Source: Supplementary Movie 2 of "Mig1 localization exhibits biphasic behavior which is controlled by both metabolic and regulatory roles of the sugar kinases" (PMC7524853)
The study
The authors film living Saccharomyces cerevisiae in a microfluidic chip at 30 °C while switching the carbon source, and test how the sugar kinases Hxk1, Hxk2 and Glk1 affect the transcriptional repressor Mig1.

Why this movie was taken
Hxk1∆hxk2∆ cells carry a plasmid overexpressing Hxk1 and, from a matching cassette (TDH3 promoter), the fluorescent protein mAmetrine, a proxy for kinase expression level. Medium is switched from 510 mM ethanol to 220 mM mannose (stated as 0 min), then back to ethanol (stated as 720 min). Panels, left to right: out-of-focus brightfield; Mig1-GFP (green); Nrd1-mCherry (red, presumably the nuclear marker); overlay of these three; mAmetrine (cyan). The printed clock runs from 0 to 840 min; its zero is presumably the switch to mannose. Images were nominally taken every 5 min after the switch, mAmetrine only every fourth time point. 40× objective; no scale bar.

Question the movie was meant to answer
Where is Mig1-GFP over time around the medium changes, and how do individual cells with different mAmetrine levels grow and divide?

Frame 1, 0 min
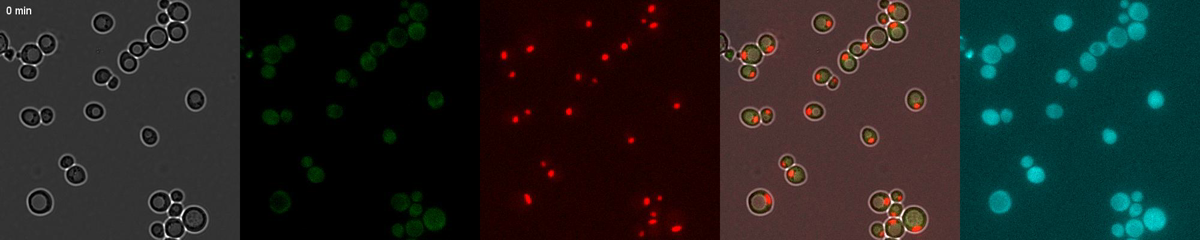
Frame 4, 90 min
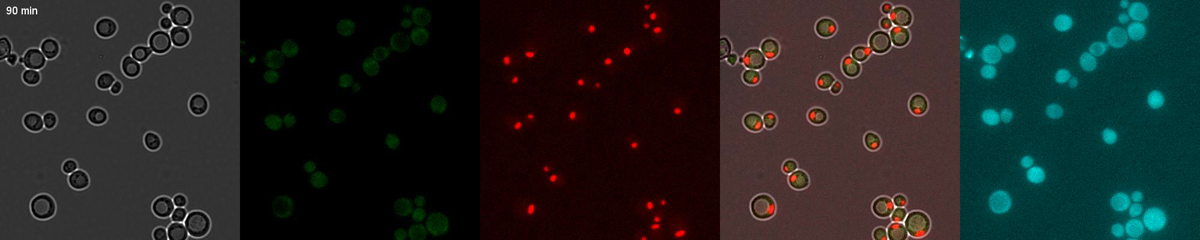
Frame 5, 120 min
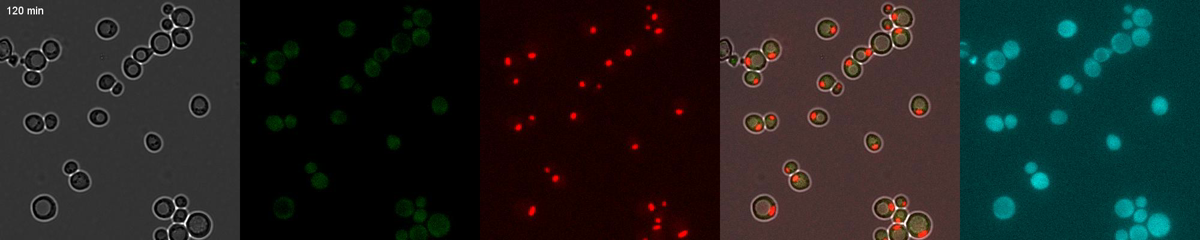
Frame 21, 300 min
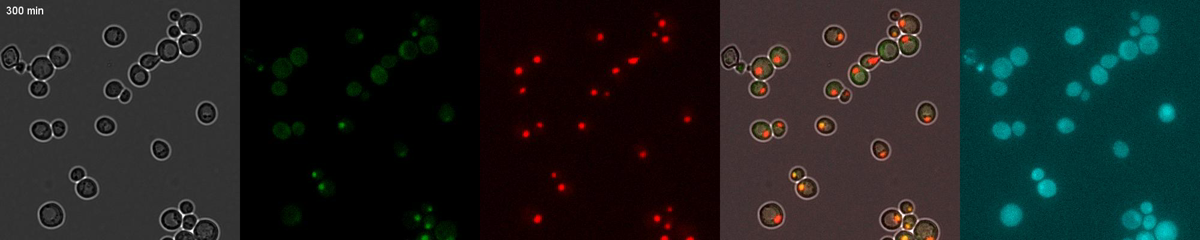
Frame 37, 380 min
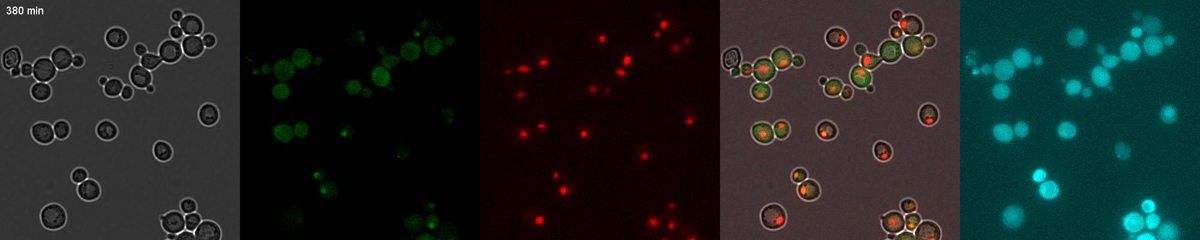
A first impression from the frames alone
A near-uniform Mig1 import splits within minutes into cells that hold it and cells that release it. Seen: Mig1 is nuclear in nearly all cells at 245 min, the left cluster has lost most of it by 250 min, and about half the cells keep it at 280-300 min. mAmetrine before mannose did not predict which. The wild-type companion cells hold it through this time. Inference: sensing of sugar entry works everywhere, but a second process, perhaps Snf1 reactivation as ATP or sugar phosphates change, divides the population. Hxk1 dose alone does not explain the split.

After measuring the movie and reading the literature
After mannose, cells release or keep nuclear Mig1
In one movie of yeast overproducing the sugar kinase Hxk1, 23 of 25 tracked nuclei took up the repressor Mig1 on switching to mannose, after which 10 of 24 lost it within about 20 minutes and 14 of 24 kept it for 45 minutes or more; the cause is untested, and a link to later budding is suggestive only.

What could not be tested comes first: Hxk1 itself, Snf1, ATP and sugar phosphates were not imaged, there is no empty-vector movie, budding was scored unblinded, and the supplementary figure with single-cell traces was not available. The cause of the split is therefore open.

The observation itself holds. Yeast growing on ethanol keep Mig1 in the cytoplasm, and mannose, arriving between clock 240 and 245 min, drives it into the nucleus in 23 of 25 tracked nuclei, to very different degrees. Within five minutes four nuclei have lost over 90% and the left cluster about 75-90%. At 50-65 min 10 of 24 nuclei keep under a quarter of their peak and 14 of 24 over half, with none between. The nuclear marker stays bright and GFP returns to the cytoplasm, so this is export. However, the 24 nuclei form about 12 clumps and only one is mixed; relatives or neighbours share behaviour. Wild-type nuclei hold, 3 of 3. The Hxk2 movie shows staggered but mostly slower release, with strong import in only 6 of 13 spots.

The first reader's claim that mAmetrine before mannose does not predict is partly wrong. Holders are slightly brighter (AUC 0.76, p=0.035), but this fails after correction for size or clump. mAmetrine is a destabilised stand-in, so the real dose remains possible.

Growth differs between the groups, tentatively. All 8 scored releasers budded against 8 of 14 holders (p=0.051), and they budded earlier (p=0.002; 0.025 with readings shifted against the claim). Against this, retention does not rank bud time cell by cell (p=0.11), and clump-level support is thin (p=0.045, n=12). Holders are also not one kind: those that never bud imported less Mig1 than those that bud late. In the Hxk2 movie 5 of 5 releasers grew against 1 of 7 others, but those others imported weakly and two looked moribund.

The likeliest account is that low kinase flux gives the short pulse the authors describe in the double mutant, and high flux gives retention and sometimes mannose toxicity. Releasers did not import less at first (70 vs 53, p=0.23), so a second variable, such as the start-up state of glycolysis, is nearly as likely.

The paper already reports transient import, variability and dose-linked arrest; Figure 3 reduces the first hour to a maximum. What remains is a count of fast releasers and holders and a lead on growth: a new case of known heterogeneity.

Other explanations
1. A second variable sets release (transporters, ATP or phosphate, cell-cycle stage; bistable glycolytic start-up is one form). For: weak proxy, gap in retention, strong import in releasers. Against: none of it is measured. Probability 0.35.
2. Clonal inheritance or local medium. For: 11 of 12 clumps (including single cells) are all-hold or all-release. Against position alone: nucleus 4 releases while neighbours 1 and 2 hold. Inherited plasmid dose would merge with the main account. Probability 0.17.
3. Unsynchronised Mig1 pulsing. Against: releasers stay low and holders high for most of an hour. Probability 0.05.
4. Focus, bleaching or display. Against: marker intact, cytoplasmic GFP rises. Probability 0.03.

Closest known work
Nearest: PMC7524853 (source, opened). Same: transient import, variability, dose-linked arrest. Left as new: the count of fast releasers and holders in the first hour, and a tentative link to budding.
PMC5460408 (opened in passages): Mig1 import after glucose upshift varies between cells and follows uptake and glycolytic flux; no kinase overexpression or growth fate in passages read.
PMC5349229 (opened in passages): bistable glycolytic start-up gives growing and arrested cells in tps1Δ and 7% of wild type, read by pH; Mig1 not in passages read.
PMC4404321 (opened in passages): variable transient Mig1 exit and re-entry after glucose downshift.
PMC12642563, PMC3891604 (abstract openings seen in a check, not opened): arrest or lag heterogeneity after carbon shifts.

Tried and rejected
Automatic segmentation merged clumps; nuclei were tracked and cell circles set by hand. Defocus, bleaching, saturation and clock offset were rejected as causes. Strict 'mAmetrine does not predict' was rejected, but prediction fails size and clump correction. mAmetrine does not rank bud time (p=0.15 by cell, 0.18 by clump). Retention as a graded predictor of bud time failed by cell (p=0.11). My first statement that movie 3 shows no similar relation to growth was wrong and is corrected. A post hoc alternative, weak early import marks never-budding cells (46 against 91 and 71 grey levels; p=0.0045 against all budding cells), is noted, not claimed. Literature searches: checks.

